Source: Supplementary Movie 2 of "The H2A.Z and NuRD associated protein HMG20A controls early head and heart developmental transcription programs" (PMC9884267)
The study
The authors examine the chromatin-binding protein HMG20A, its partners and genomic binding sites, and test what its depletion does in Xenopus laevis embryos and in mouse embryonic stem cells (mESCs) differentiated into neural crest cells or cardiomyocytes.

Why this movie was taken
It belongs to a set of four live-imaging movies comparing wild-type mESCs with three Hmg20a-depleted (DP) clones at Day7.5 of the cardiomyocyte protocol. By the listed order, this one should be DP clone #06; no label in the frames confirms it. Depletion was by CRISPR/Cas9 insertion of a triple terminator behind the first ATG of Hmg20a. Embryoid bodies were formed in hanging drops and each was moved on Day6 to a gelatin-coated well. Single greyscale panel, apparently transmitted light, with no fluorescent marker described; 20x magnification. No scale bar, clock or frame interval is given; many of the frames are duplicates.

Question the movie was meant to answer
Do the cells show contractile activity at this stage of differentiation and, if so, where and how regularly?

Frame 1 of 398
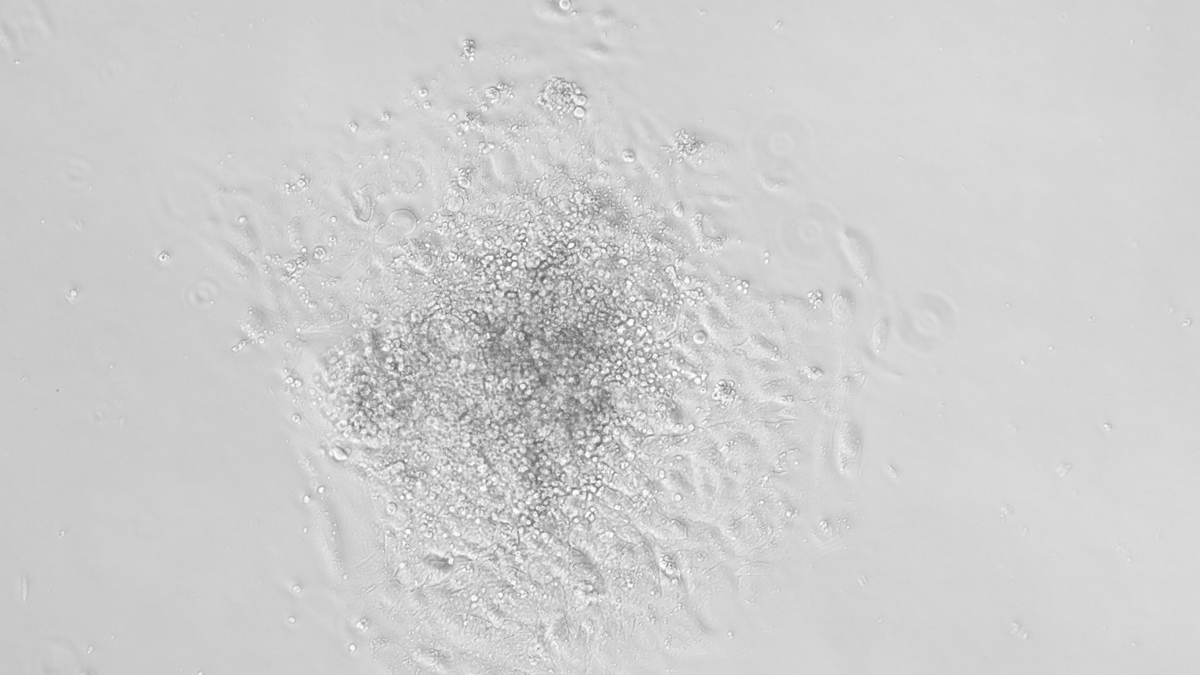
This embryoid body, grown from mouse stem cells probably lacking HMG20A (clone #06 by listing order), has attached to the gelatin and is spreading from a multilayered core into a thin outgrowth. The core absorbs and scatters more light where cells are piled up, and many small, rounded, refractile cells sit on it; some may be dying or shed, but without a viability marker that is a guess. Around it, flatter, elongated cells have crawled outward, showing that the aggregate adheres and its cells migrate.

In wild-type embryoid bodies, some mesodermal cells become cardiomyocytes at about this stage. Pacemaker-like cells depolarize spontaneously, calcium enters and triggers further release from the sarcoplasmic reticulum, and sarcomeric myosin pulls on actin. Gap junctions pass the excitation on, so a patch shortens together and drags its neighbours.

HMG20A is known from other work to associate with chromatin regulators, including the LSD1–CoREST complex, so its loss could disturb the gene programme that builds this machinery. Beating is the functional readout: absent, local, or coordinated and regular. One still frame cannot show contraction, and unlabelled morphology cannot identify cardiomyocytes, so this frame only sets the resting reference; rhythmic, reversible displacement within the core or outgrowth would be the evidence.

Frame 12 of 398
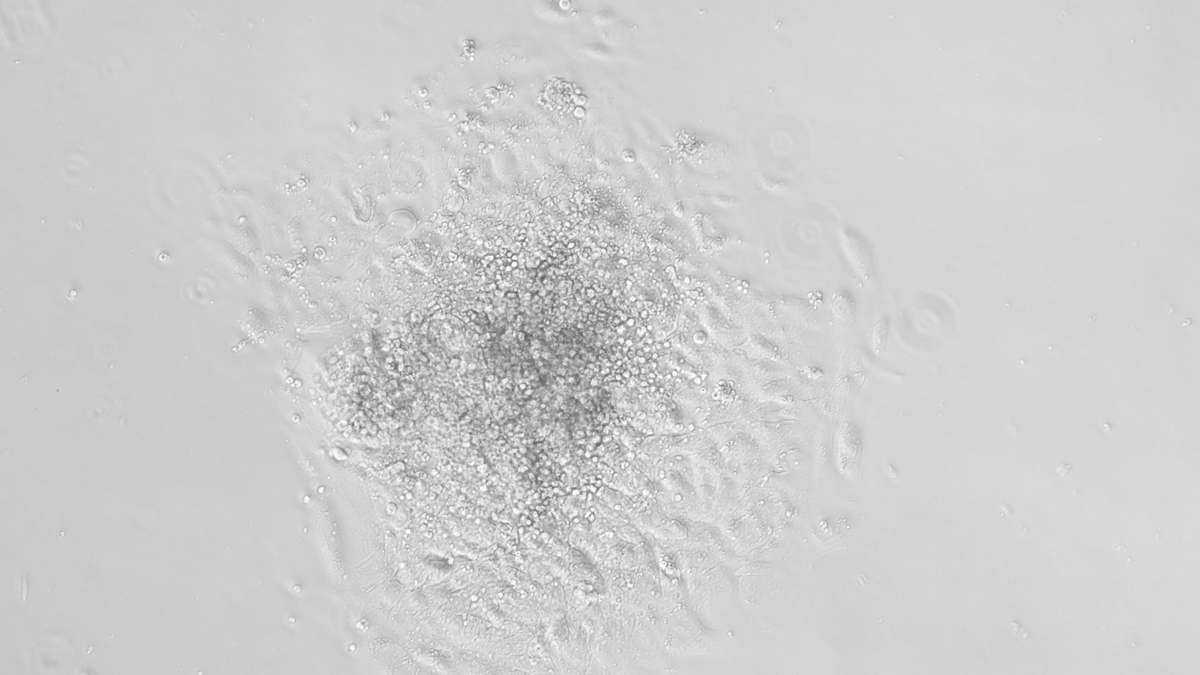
The embryoid body stays mechanically quiet over this short stretch: the rounded cells on the core, the vesicle-like structure at its margin and the elongated outgrowth cells all keep their places, with no patch shortening and relaxing. The only displacement is a slight drift of out-of-focus particles, probably floating in the medium, which needs no force from the cells.

A coupled group of beating cardiomyocytes would be expected to tug on the passive cells attached to it, so the still neighbours argue against a strong contraction at the moments sampled. That fits a failure to build the contractile or pacemaking machinery, but equally a pause between beats, or a twitch too small or too deep in the core to see. With no frame interval and many duplicates, the real time covered may be shorter than one beat cycle, so this does not yet show that the cells, probably HMG20A-depleted, cannot beat.

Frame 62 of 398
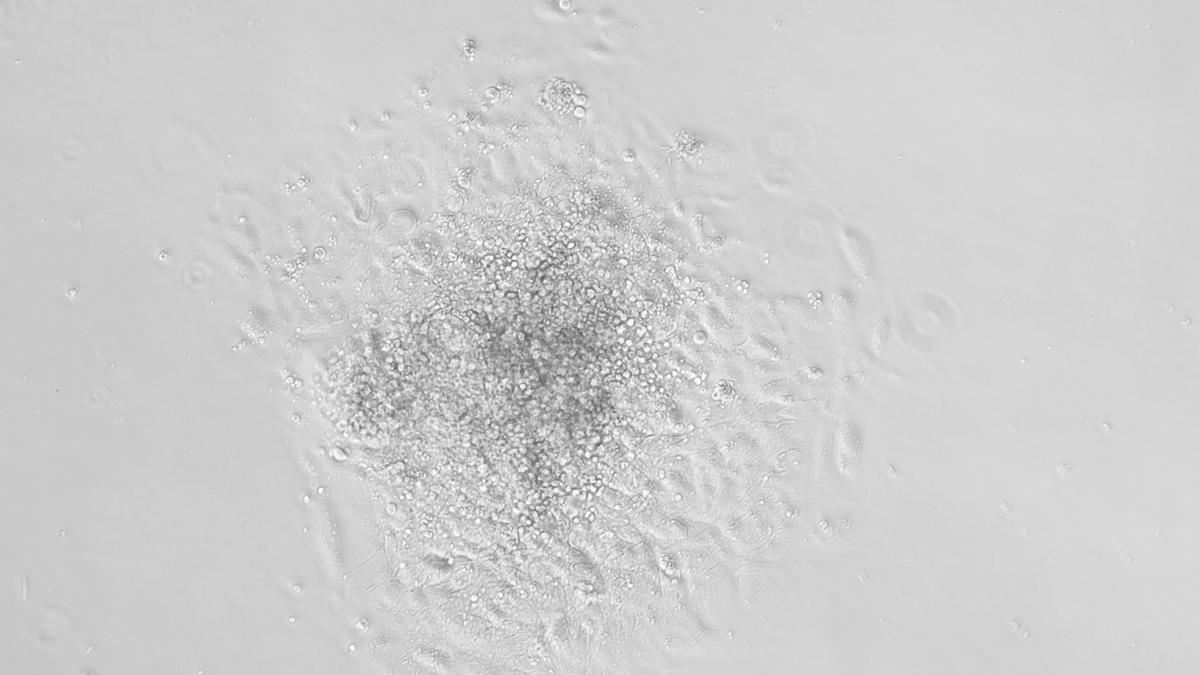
The embryoid body still shows no contraction: core cells, the vesicle-like structure at the margin and the flat outgrowth cells hold the same positions, with no patch shortening and recoiling. The largest change lies outside the tissue, where an out-of-focus particle beside the outgrowth drifts steadily in one direction, as medium flow alone would carry it.

This stretch weakens the idea that the earlier stillness was just a pause between beats. In the companion wild-type movie, which repeats images at a similar rate, the tissue shortens and recoils about once every 42 frames and each beat spans several distinct images, so these 50 frames are long enough for at least one wild-type beat. The outgrowth cells have not visibly crawled either. Migrating cells usually take many minutes to move a body length, so this stretch is probably only seconds long, enough to judge beating but not spreading. The quiet core could reflect missing cardiomyocytes, or cardiomyocytes that are present but immature or electrically silent; unlabelled images cannot separate these.

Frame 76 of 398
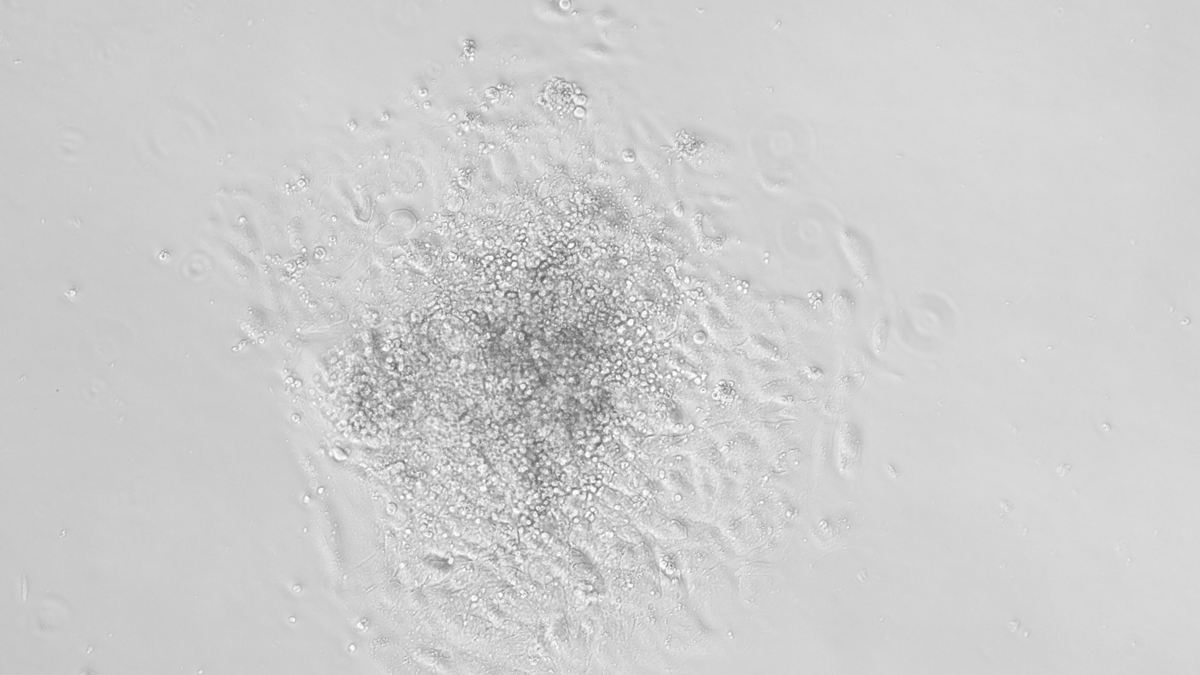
The embryoid body remains mechanically silent. Cells on the core, the vesicle-like structure at its margin and the nearby elongated outgrowth cells keep the same spacing through several closely spaced moments, with no shortening and recoil. Only out-of-focus particles beyond the outgrowth shift, most simply through drift in the medium.

On its own this stretch adds little, because 14 frames are only about a third of a beat cycle in the companion wild-type movie and could fall within one relaxed phase. Its value is that it continues the earlier quiet without a break. The stillness does not mean the cells lack force: adherent cells normally hold steady tension through non-muscle actomyosin and their substrate attachments, which balances out without visible movement. What is missing is the rapid, cyclic shortening that calcium-triggered sarcomeres would produce. HMG20A loss probably could delay or block that cardiac programme, but this single embryoid body cannot show the cause.

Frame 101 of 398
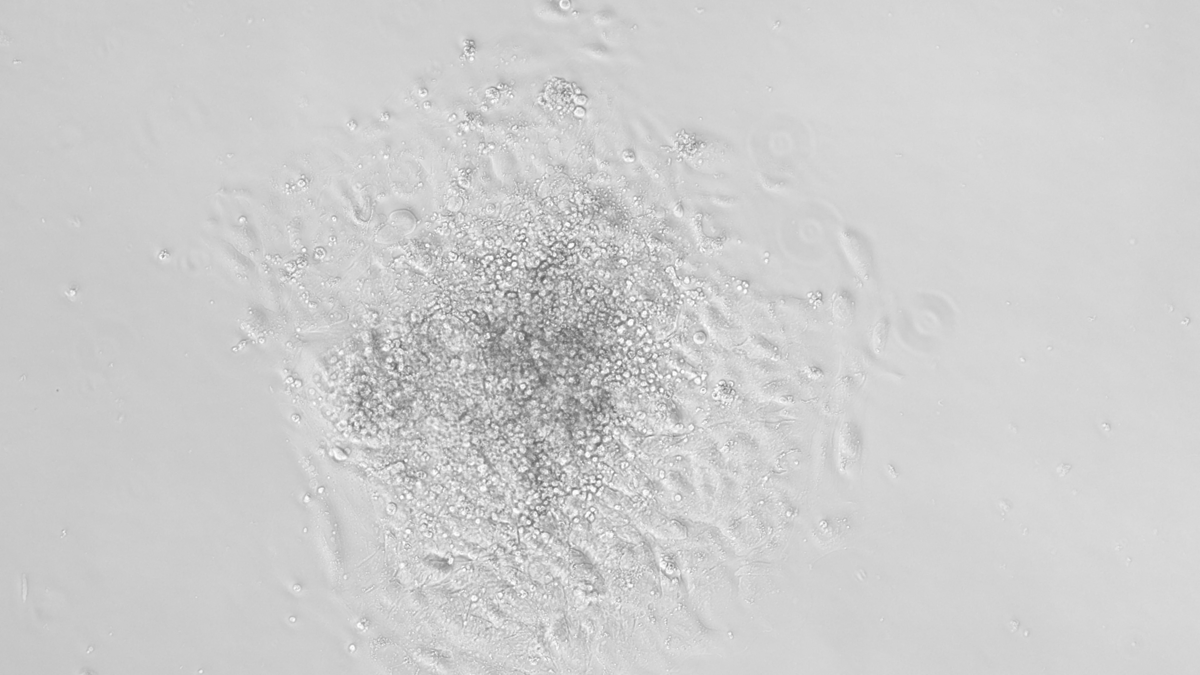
The embryoid body again shows no beat. The core's side lobe, the rounded cells scattered beside it, the vesicle-like structure at its margin and the thin outgrowth cells between them keep their spacing at every moment sampled. The only noticeable change is in out-of-focus particles beyond the outgrowth, one of which fades and shifts slightly, as drifting debris would.

The thin outgrowth beside the lobe is a useful place to look, because flat cells attached to a contracting mass would probably be pulled toward it and spring back. Their stillness adds modest evidence against a strong, coordinated beat on this flank. A small contractile group buried in the core could still be hidden if the surrounding tissue and gelatin attachments absorb its force. Nor can the images exclude electrical or calcium activity without shortening, which would need a calcium or voltage reporter to detect.

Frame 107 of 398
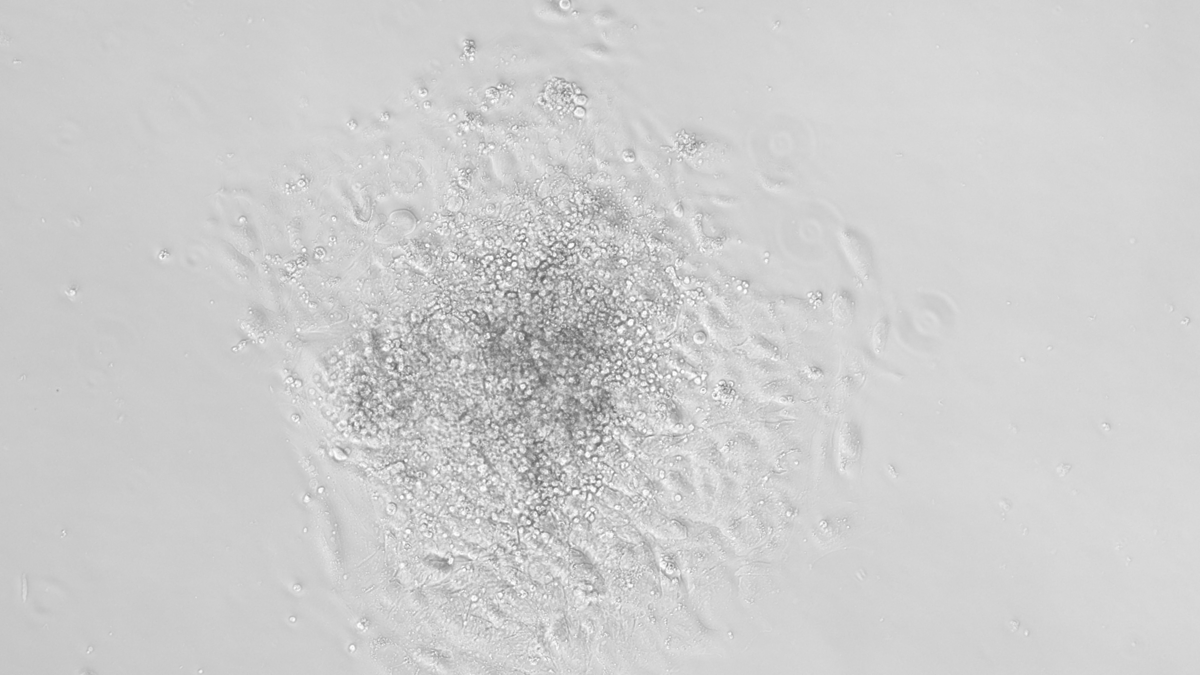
The embryoid body did not visibly change over this short interval. The side lobe, the rounded cells on its edge and the long, flat outgrowth cell lying alongside it stay in register, with no inward pull or recoil. The only shifts are in faint, out-of-focus particles over the bare gelatin, which the medium can carry without any cell force.

Six frames add little independent evidence. Beating areas in mouse embryoid bodies commonly contract about once or a few times per second, so at ordinary video rates this stretch could fall between two beats. The result is consistent with the earlier quiet on this flank and still leaves open whether cardiomyocytes are absent, immature or electrically silent in these probably HMG20A-depleted cells.

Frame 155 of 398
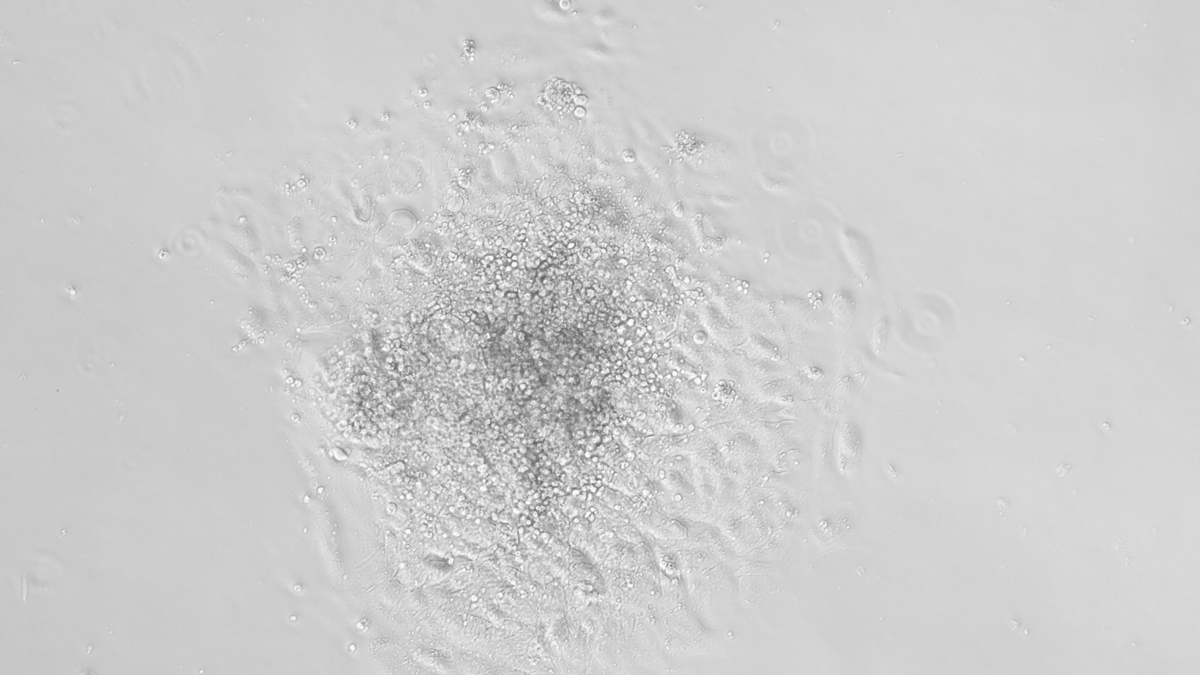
The embryoid body remains without visible contraction over this longer stretch. The side lobe, the vesicle-like structure at its edge and the long outgrowth cell beside it keep their spacing, and the core's dense patches keep their outlines. Faint out-of-focus particles outside the tissue do shift, so real time is passing despite the duplicates, and the tissue's stillness is not simply a repeated image.

These 48 frames are slightly longer than one beat cycle in the companion wild-type movie, where each beat spreads over several distinct images. No region of the core here moves by more than about a fiftieth of a rounded cell's width. Together with the earlier stretches, this makes a strong, regular rhythm at a wild-type pace very unlikely, though a rare or very weak twitch, or one too deep to move the visible layer, remains possible. If HMG20A loss is responsible, it probably acts before or during assembly of the beating machinery, but the movie cannot say at which step.

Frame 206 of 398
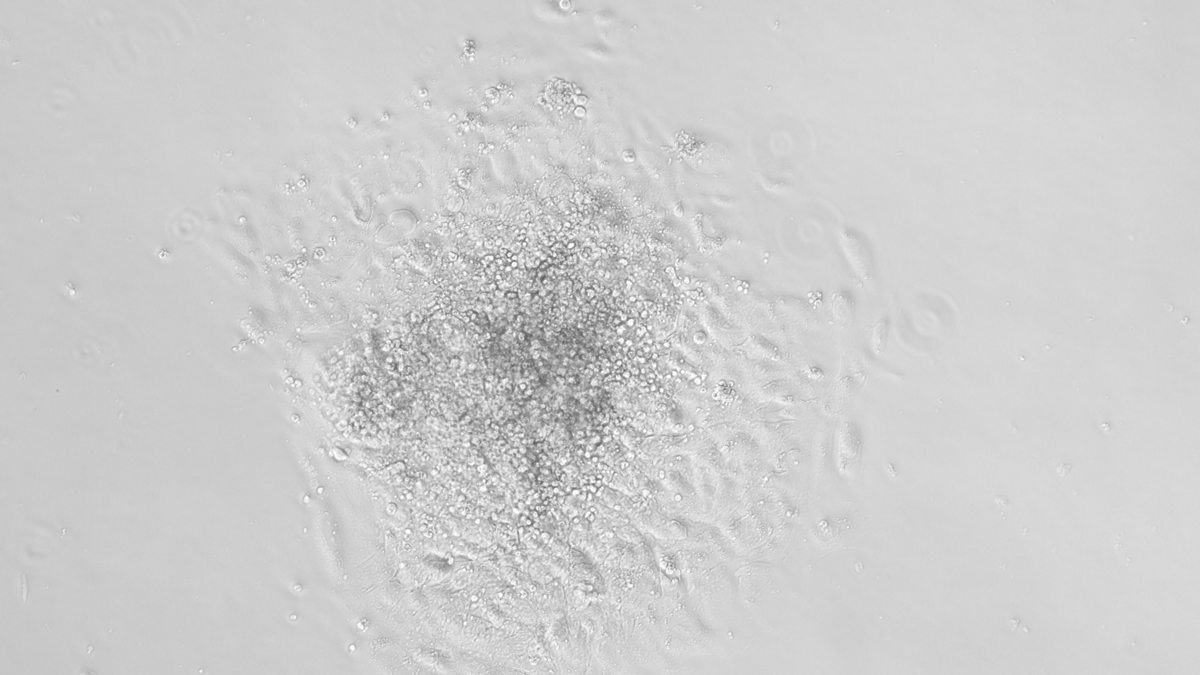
The embryoid body shows no visible beat as the movie passes its midpoint. The side lobe, the refractile vesicle-like structure on its edge and the long outgrowth cell all keep their positions. Faint, out-of-focus particles drift, and a few loosely held rounded bodies at and beyond the outgrowth edge creep or turn by about a tenth of their width, without springing back.

A beating mass would tug attached bodies to and fro, so this slow creep is better explained by weak adhesion and gentle medium flow. The rounded cells that do keep their places are probably held by adhesion and would act as passive markers of any pull beneath them. In other mouse protocols beating is scored from about day 8 (PMC4514823), so day 7.5 is early, and the companion wild-type culture already beats at this stage. Slowed differentiation in these probably HMG20A-depleted cells could still look the same as a lasting block; later time points and cardiac markers would be needed to separate them.

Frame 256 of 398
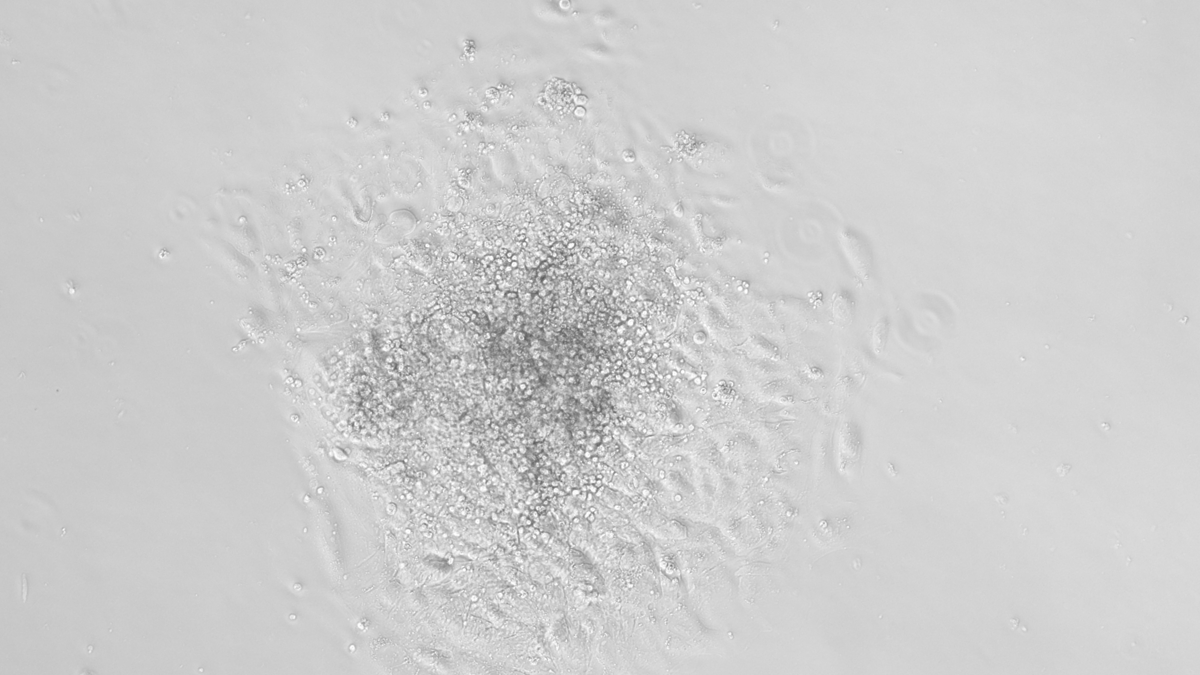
The embryoid body still does not visibly contract: the side lobe, the cells along its flank, the small cell cluster at the outgrowth edge and the long flat cell below it hold their places. Blurred particles over the bare gelatin and near the outgrowth drift or fade. On the core, one small refractile body begins to dim without recovering, a slow, local change probably caused by a loosely held rounded cell tilting or shifting in depth, not by muscle-like shortening.

The quiet extends to individual cells in the thin outgrowth, where a twitch should be easier to see than in the core. In other cultures, isolated cardiomyocytes can beat alone, and poorly coupled ones beat out of step. Lost gap-junction coupling alone would therefore probably leave scattered, uncoordinated twitches, and none is seen here. That slightly favours too few cardiomyocytes, or cells unable to pace or shorten, in these probably HMG20A-depleted cells, though rare twitches or ones deep in the core remain possible.

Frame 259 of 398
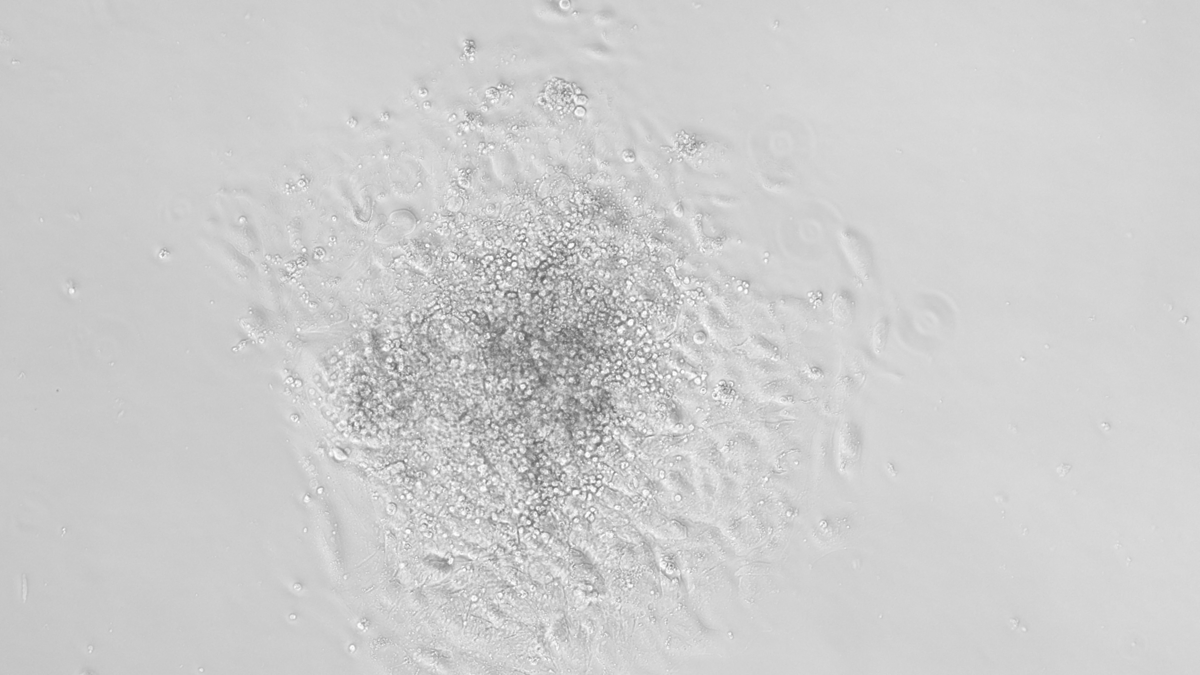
The embryoid body did not visibly change over these three frames. The side lobe, the vesicle-like structure at its edge, the rounded cells along the flank and the long, flat outgrowth cell all hold their positions, with no inward pull or recoil. Only faint, out-of-focus particles over the bare gelatin shift or fade, so the two moments are probably not duplicates of one image, even though the tissue looks the same in both.

Such a short interval adds little: it could fall entirely in the relaxed phase between beats, or both moments could miss a brief twitch. It agrees with the earlier quiet on this flank, but does not help decide whether these probably HMG20A-depleted cells lack cardiomyocytes, are delayed, or have cardiomyocytes that do not pace or shorten.

